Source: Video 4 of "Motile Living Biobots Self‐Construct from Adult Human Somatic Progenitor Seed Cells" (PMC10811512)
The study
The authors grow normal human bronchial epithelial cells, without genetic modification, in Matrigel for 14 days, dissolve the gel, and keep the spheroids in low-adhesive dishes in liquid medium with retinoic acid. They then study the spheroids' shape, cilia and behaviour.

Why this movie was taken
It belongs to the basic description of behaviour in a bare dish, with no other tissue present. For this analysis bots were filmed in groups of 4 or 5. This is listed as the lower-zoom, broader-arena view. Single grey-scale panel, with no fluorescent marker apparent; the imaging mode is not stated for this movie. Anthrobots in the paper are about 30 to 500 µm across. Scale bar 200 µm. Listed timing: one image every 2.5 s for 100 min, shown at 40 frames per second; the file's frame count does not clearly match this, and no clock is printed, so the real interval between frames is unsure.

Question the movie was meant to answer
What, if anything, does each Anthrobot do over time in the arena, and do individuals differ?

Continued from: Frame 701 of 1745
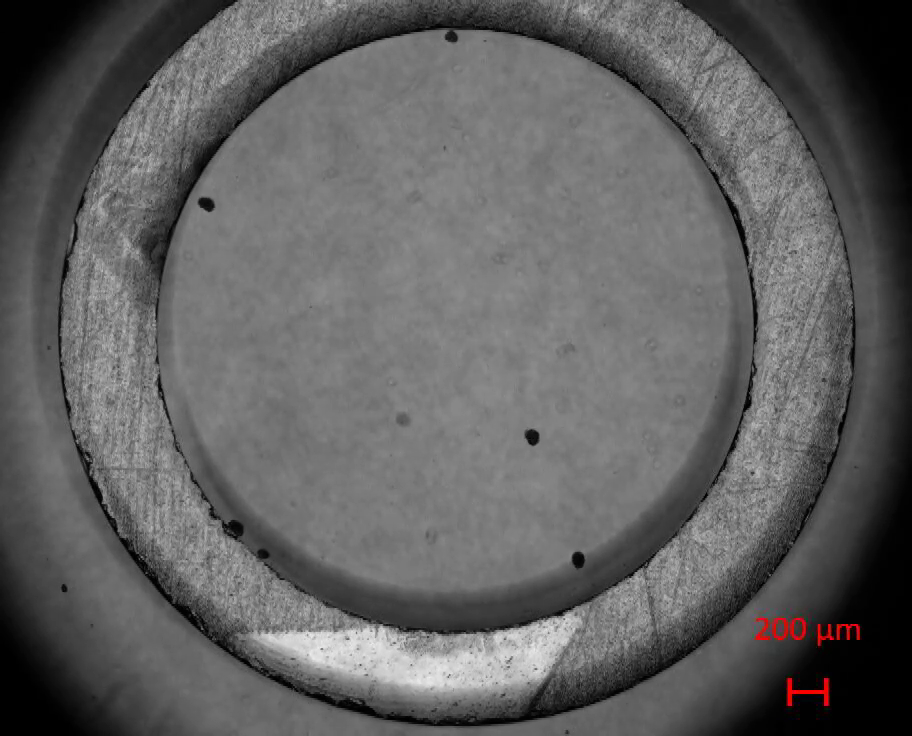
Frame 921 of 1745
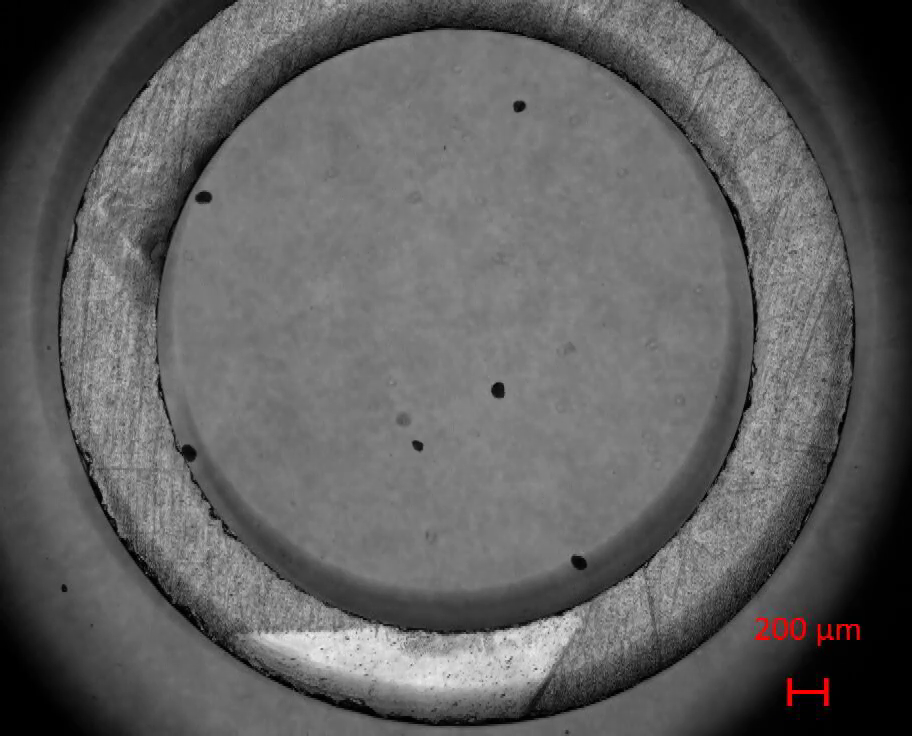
The wall-follower twice runs into the lodged bot and is thrown off the edge, so its wall-hugging can be broken by contact. At about frame 706 they touch; the lodged bot does not move, and the wall-follower crosses the arena at about 30 µm/s (2.5 s per frame), meeting the far wall by frame 751. It circulates clockwise again at about 11–13 µm/s and touches the lodged bot a second time at frames 901–907. This time the lodged bot is jolted free and moves about 470 µm clockwise by frame 921, while the wall-follower sweeps through open liquid on a clockwise arc at 32–41 µm/s. The ring therefore probably slows it two- to threefold.

Contact, pushing directly or through ciliary flow, is thus the likeliest cause of the release. The release argues against permanent adhesion and, if the bot is swimming, against failed cilia.

The lingering bot leaves the wall after frame 772, with no neighbour close, and then loops clockwise about 230 µm wide every 50 frames at only 5–6 µm/s. That is opposite in sense to its first loops and far slower, so its thrust has probably changed. The lowest bot's in-place turning slows after about frame 870 and has nearly ceased by the end. The central bot drifts roughly 150–200 µm while circling; the near-wall bot pivots in place.

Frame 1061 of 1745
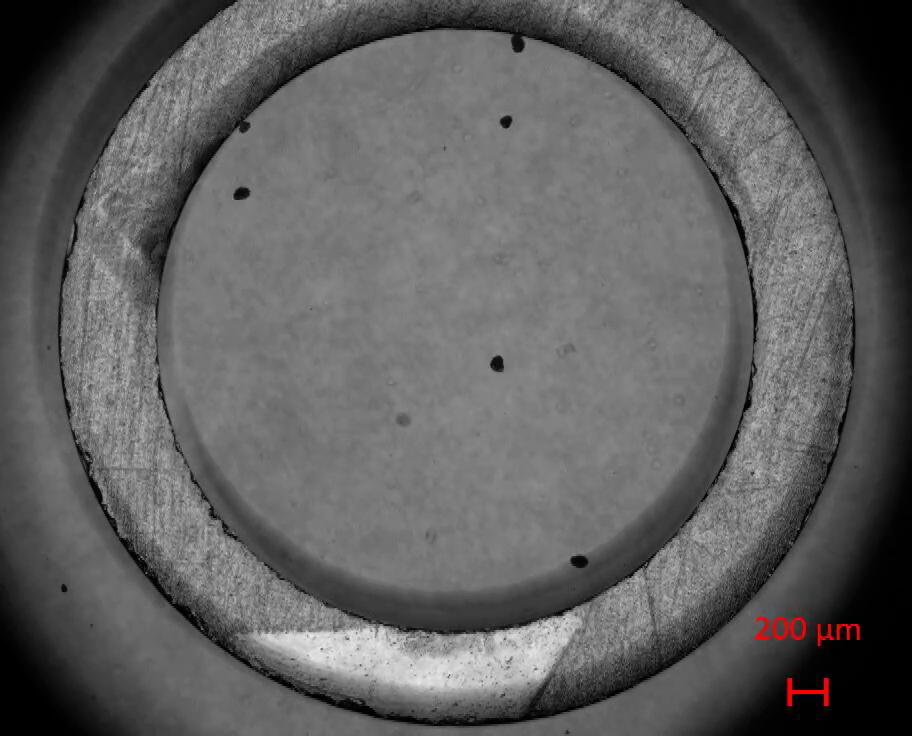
The freed Anthrobot, the larger former partner, is swimming strongly again, so its long stop was entrapment, not failed cilia. It follows the left wall clockwise until it collides with the near-wall bot at about frame 967, wedges past it, and crosses the arena at about 19–25 µm/s (2.5 s per frame), curving gently counterclockwise. At frames 1018–1024 it hits the central bot and turns sharply toward the upper wall, which it reaches by frame 1057. Both bends are opposite to its earlier clockwise loops; the collision made the sharper one, and a change in body tilt or ciliary balance could explain the other. Its larger body stays recognisable through both contacts, so identities did not swap.

The near-wall bot is pushed about 200 µm inward during that collision and goes on pivoting in its new place, so its pivoting does not need the wall. The lowest bot no longer turns at all. Snagging, cancelling thrust or stopped cilia would each explain that.

The wall-follower regains the bottom wall by frame 937 and travels about 4 mm clockwise at about 13 µm/s. It passes the jagged stretch now that the lodged bot has gone, supporting contact as what threw it off. The lingering bot keeps its slow clockwise loops, and the central bot circles while drifting.

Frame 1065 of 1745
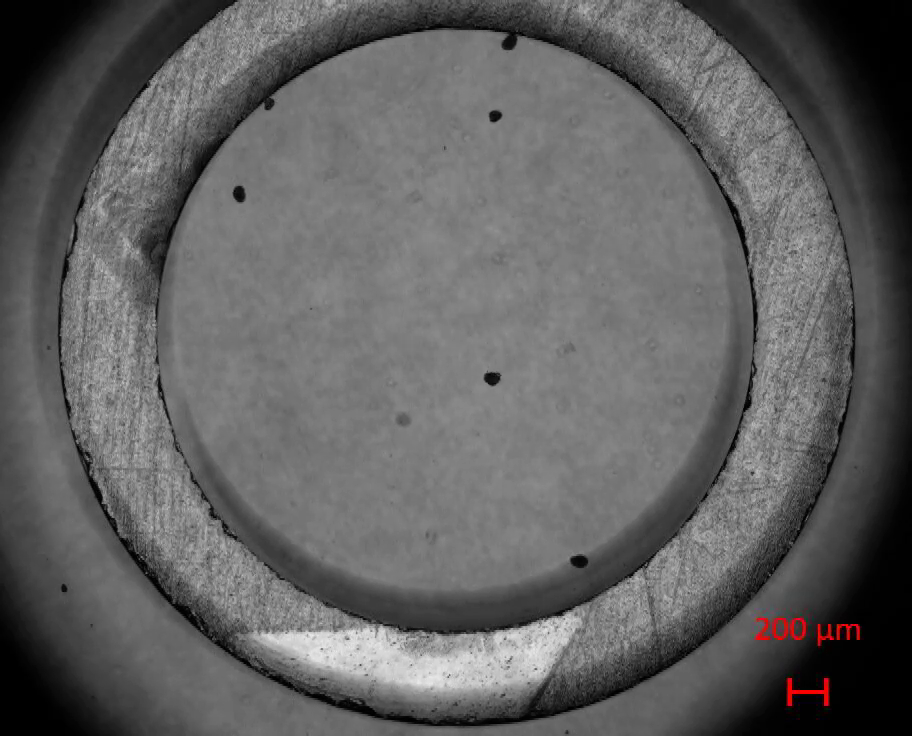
The Anthrobots differ even over these few frames, though their thrust is probably steady. The wall-follower advances about 110 µm clockwise, about 11 µm/s (at 2.5 s per frame), while the bot displaced from the wall pivots counterclockwise by roughly 50° with almost no travel. Thrust can thus go nearly all into progress or nearly all into rotation.

The central bot moves about 115 µm, then returns roughly 70 µm as its shape turns. That suggests a tight loop: even a bot with little net travel propels itself strongly.

The freed bot slides only about 30 µm counterclockwise along the upper wall, well below its open-liquid pace, while its long axis swings round. That is consistent with wall drag or thrust pointing into the wall as it reorients after arriving. The lowest bot neither travels nor turns, so its standstill persists, perhaps through snagging or weaker cilia. The lingering bot drifts about 45 µm.

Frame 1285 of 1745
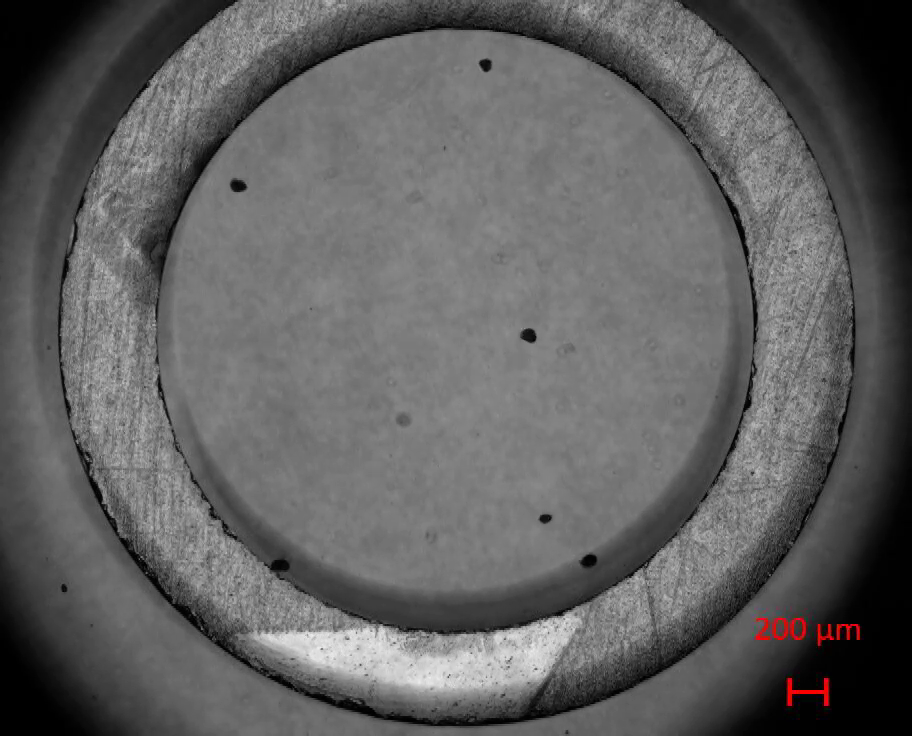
The wall-follower catches the freed Anthrobot and again gives up the edge, then shows a turning habit that the wall had hidden. The freed bot has left the upper wall clockwise, so its brief counterclockwise slide was not a lasting bias. It travels about 5.3 mm along the edge, mostly at 9–13 µm/s (2.5 s per frame); wall-following is therefore something several bots can do. The smaller wall-follower closes from behind at about 15 µm/s, touches it at frames 1168–1174, and is thrown into open liquid. There it circles clockwise at about 37 µm/s, more than twice its wall pace, on loops that tighten from about 750 to 500 µm wide and from 25 to 17 frames each. Its cilia therefore carry a strong rightward turning bias, and wall contact slows it. The freed bot continues alone and stops at the jagged stretch at about frame 1276.

The lingering bot makes a wide, slow clockwise arc over about 500 µm. The central bot drifts about 250 µm while circling. The displaced near-wall bot pivots in place. The lowest bot stays motionless although the freed bot passes within 160 µm at frame 1201, but shifts about 50 µm at the very end, between frames 1282 and 1285.

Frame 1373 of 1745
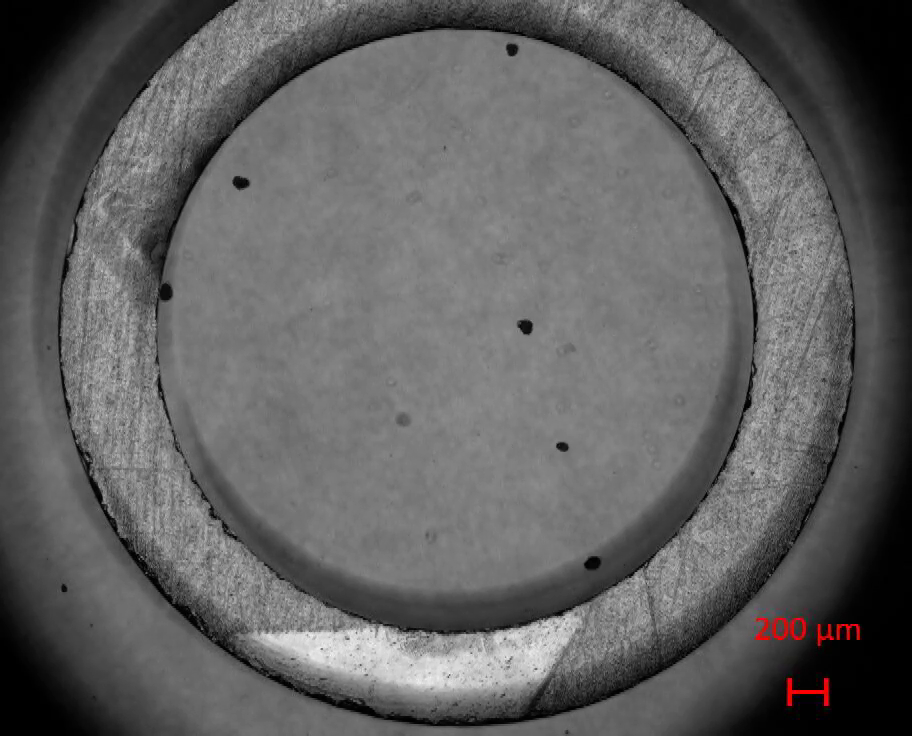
The wall-follower keeps circling clockwise in open liquid, so its turning bias is steady. Its loops are about 500–600 µm wide, 17–21 frames each, at about 37 µm/s (2.5 s per frame), with its long axis turning along the path. A bot travelling clockwise along the edge has the wall on its left, so this rightward bias would steer it off the wall rather than into it. Its turning could set the clockwise direction when it strikes the ring, but something else must hold it there; body shape or the flow its cilia make beside the wall is possible. Ciliates slide along surfaces through a combination of body shape and the response of their cilia to contact (PMC6284593).

The lowest bot swims again after its long standstill: it makes counterclockwise loops about 170–200 µm wide every 29 frames, but at only 7 µm/s. Its sense is unchanged, so its standstill was not permanent loss of propulsion. The wall-follower passes repeatedly, sometimes within 150 µm, so ciliary flow may have helped free it.

The freed Anthrobot stalls at the jagged stretch until about frame 1309, then pulls away and travels about 1.5 mm clockwise. No neighbour is close, so ciliary thrust alone can apparently work it loose, unlike its earlier release on contact. The lingering bot makes clockwise loops about 200 µm wide; the near-wall bot pivots and the central bot circles.

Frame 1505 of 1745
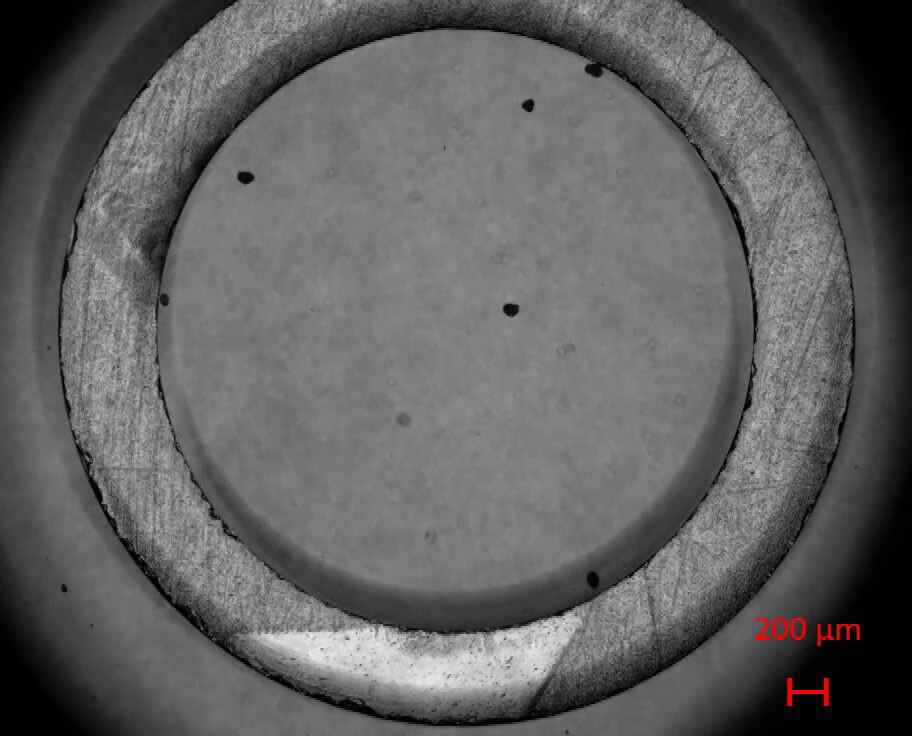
The wall-follower's open-liquid circling ends in a collision. At frames 1381–1384 it runs into the looping lowest bot, and by frame 1390 it is back on the edge travelling clockwise, its pace falling from about 37 to 10–15 µm/s (2.5 s per frame). Neighbours can therefore return it to the wall as well as throw it off. It covers about 3 mm at 8–15 µm/s and passes the jagged stretch freely. After the same contact the lowest bot slips toward the ring and slows to about 1 µm/s or less, its looping ended, probably because it is pinned or stuck there.

The freed Anthrobot travels about 2.9 mm clockwise at 8–14 µm/s, passing within roughly 155 µm of the displaced near-wall bot without lasting displacement of either. It nears the lingering bot around frame 1477 (about 115 µm between centres). At frames 1492–1498 it stops against the wall and swings its axis round, then slips back counterclockwise, so the halt is a change of heading rather than a stall. Flow from that neighbour could contribute, but the turn comes as they separate, so wall contact is also plausible.

The lingering bot keeps looping clockwise over about 250–300 µm at 3–5 µm/s. The near-wall bot pivots in place and the central bot circles.

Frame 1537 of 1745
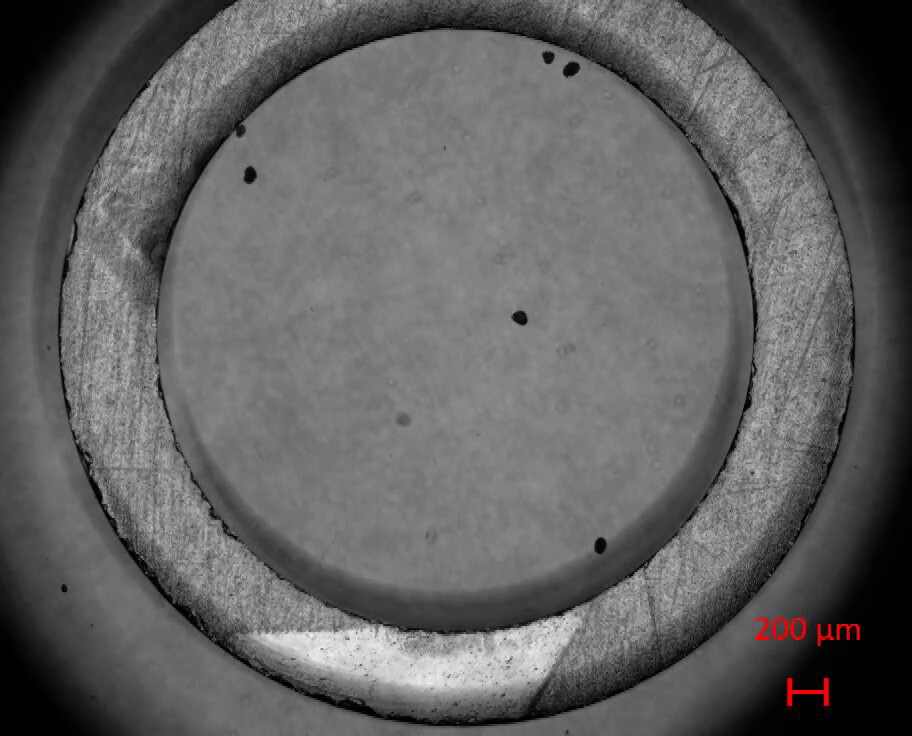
The larger Anthrobot at the upper edge, the freed bot, leaves the wall and completes a counterclockwise loop about 250 µm across in roughly 28 frames, its axis turning along the path. Earlier in the movie it looped clockwise at 15–18 µm/s; it now moves at about 10 µm/s (2.5 s per frame) in the opposite sense. A bot's turning sense is therefore not fixed, perhaps because its body has tilted or its ciliary balance has changed. The smaller, lingering neighbour creeps about 280 µm to the edge at only 3–4 µm/s. The two pass within about 150 µm at frame 1516 and end about 130 µm apart without contact; the larger's regular loop suggests its own lopsided thrust dominates over ciliary flow between them.

The wall-follower covers 0.9 mm clockwise at a steady 11–12 µm/s, passing the near-wall bot at about 180 µm with little deflection of either. The lowest bot, previously held locally, moves slowly inward about 170 µm with its axis nearly constant, so its thrust may now be better aligned, although passive drift remains possible. The central bot keeps circling within about 100 µm.

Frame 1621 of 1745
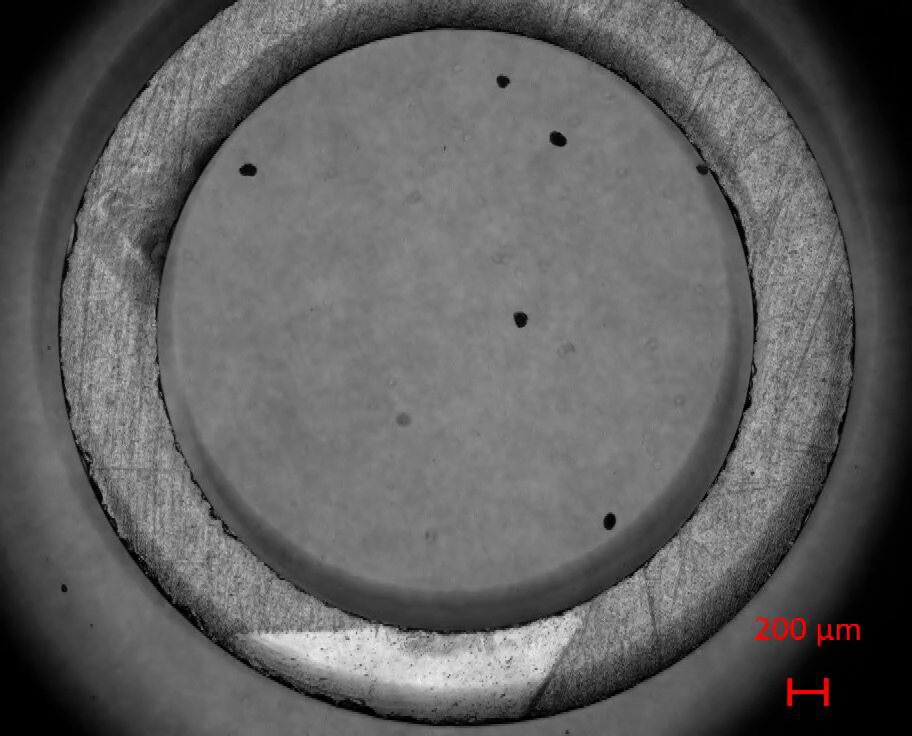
The wall-follower stays on the edge as it passes both bots near the upper wall, so neighbours at a distance do not deflect it. It covers 2.7 mm clockwise at about 10–16 µm/s (2.5 s per frame), slowing briefly to about 7 µm/s as it nears the larger one around frame 1594, then recovering. The nearby looper's flow, or wall drag, could cause that dip. Its earlier departures all followed contact.

The larger bot keeps looping counterclockwise, alternating sides about every 14 frames until frame 1593 while its loop shifts clockwise along the wall. Its orbit carries it against the smaller bot twice, at about frames 1540–1543 and 1570–1573, and each time they part within a few frames, so neither contact holds. It then swings inward by about 300 µm, and its turn loosens toward a loop of about 40 frames. The smaller bot leaves the edge and creeps about 270 µm away at roughly 1–2 µm/s, either by weak net thrust or pushed by its neighbour.

The lowest bot drifts another 130 µm inward, mostly after frame 1579, its axis still nearly fixed. Its turning thrust has apparently weakened or become balanced. The near-wall bot pivots in place and the central bot circles within about 100 µm.

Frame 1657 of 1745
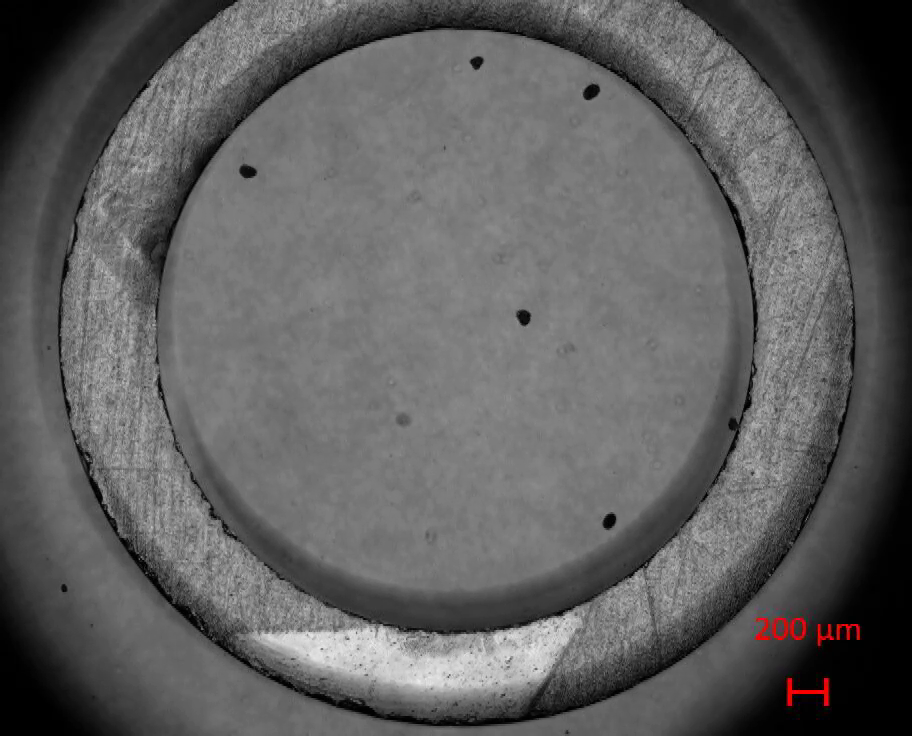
The larger bot near the upper wall is turning more gently while holding its pace, as suspected earlier. It traces about 70% of a counterclockwise loop roughly 400 µm wide, against 250 µm before, and its axis turns with the path. At about 10 µm/s (2.5 s per frame), its propulsion is close to that in the tighter loop, so the sideways imbalance in its ciliary thrust has probably eased. The central bot alternates between two sides of a spot less than 100 µm across about every six frames, fitting a loop of about 12 frames or faster.

The lowest bot now shows neither travel nor rotation. Balanced thrust should still carry it along, so adhesion to the dish, fully cancelling thrust or failing cilia fits better than improved alignment.

The smaller upper bot creeps about 175 µm back toward the wall at 2 µm/s as its neighbour moves off, favouring its own weak thrust over neighbour flow. The wall-follower covers 1.4 mm clockwise at about 16 µm/s, slowing briefly during frames 1639–1651. The near-wall bot reorients in place.

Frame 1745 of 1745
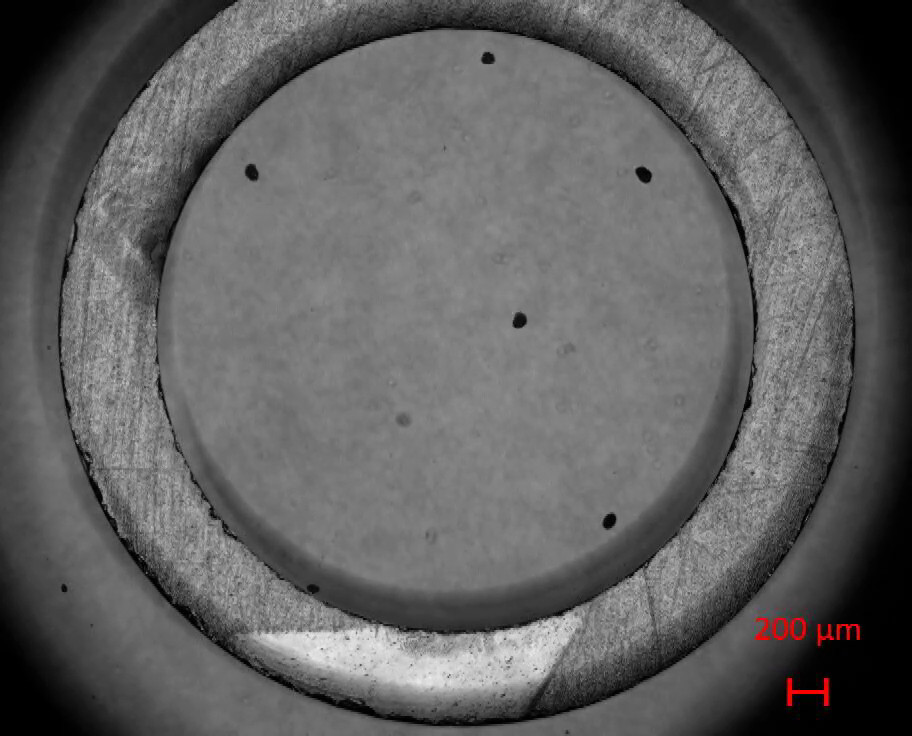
The Anthrobots end the movie as distinct movers, as expected if each carries its own cilia layout. The larger upper bot moves off the wall in drifting counterclockwise loops. It takes about 47–52 frames per loop, each about 300 µm wide, with its centre shifting about 200–250 µm each time, so its turn is about as loose as just before. Its speed has eased slightly to about 8 µm/s (2.5 s per frame).

The smaller upper bot reaches the edge by frame 1672, then slips along it, turns inward and slows. This small clockwise arc at about 2 µm/s suggests weak thrust with its own bias.

The wall-follower covers about 2.5 mm clockwise at a fairly even 11–16 µm/s. It passes about 240 µm from the lowest bot, which neither travels nor turns, so adhesion or failed cilia remain the likeliest explanations. The central bot circles within about 150 µm and the near-wall bot pivots in place within about 35 µm, so both still propel themselves.

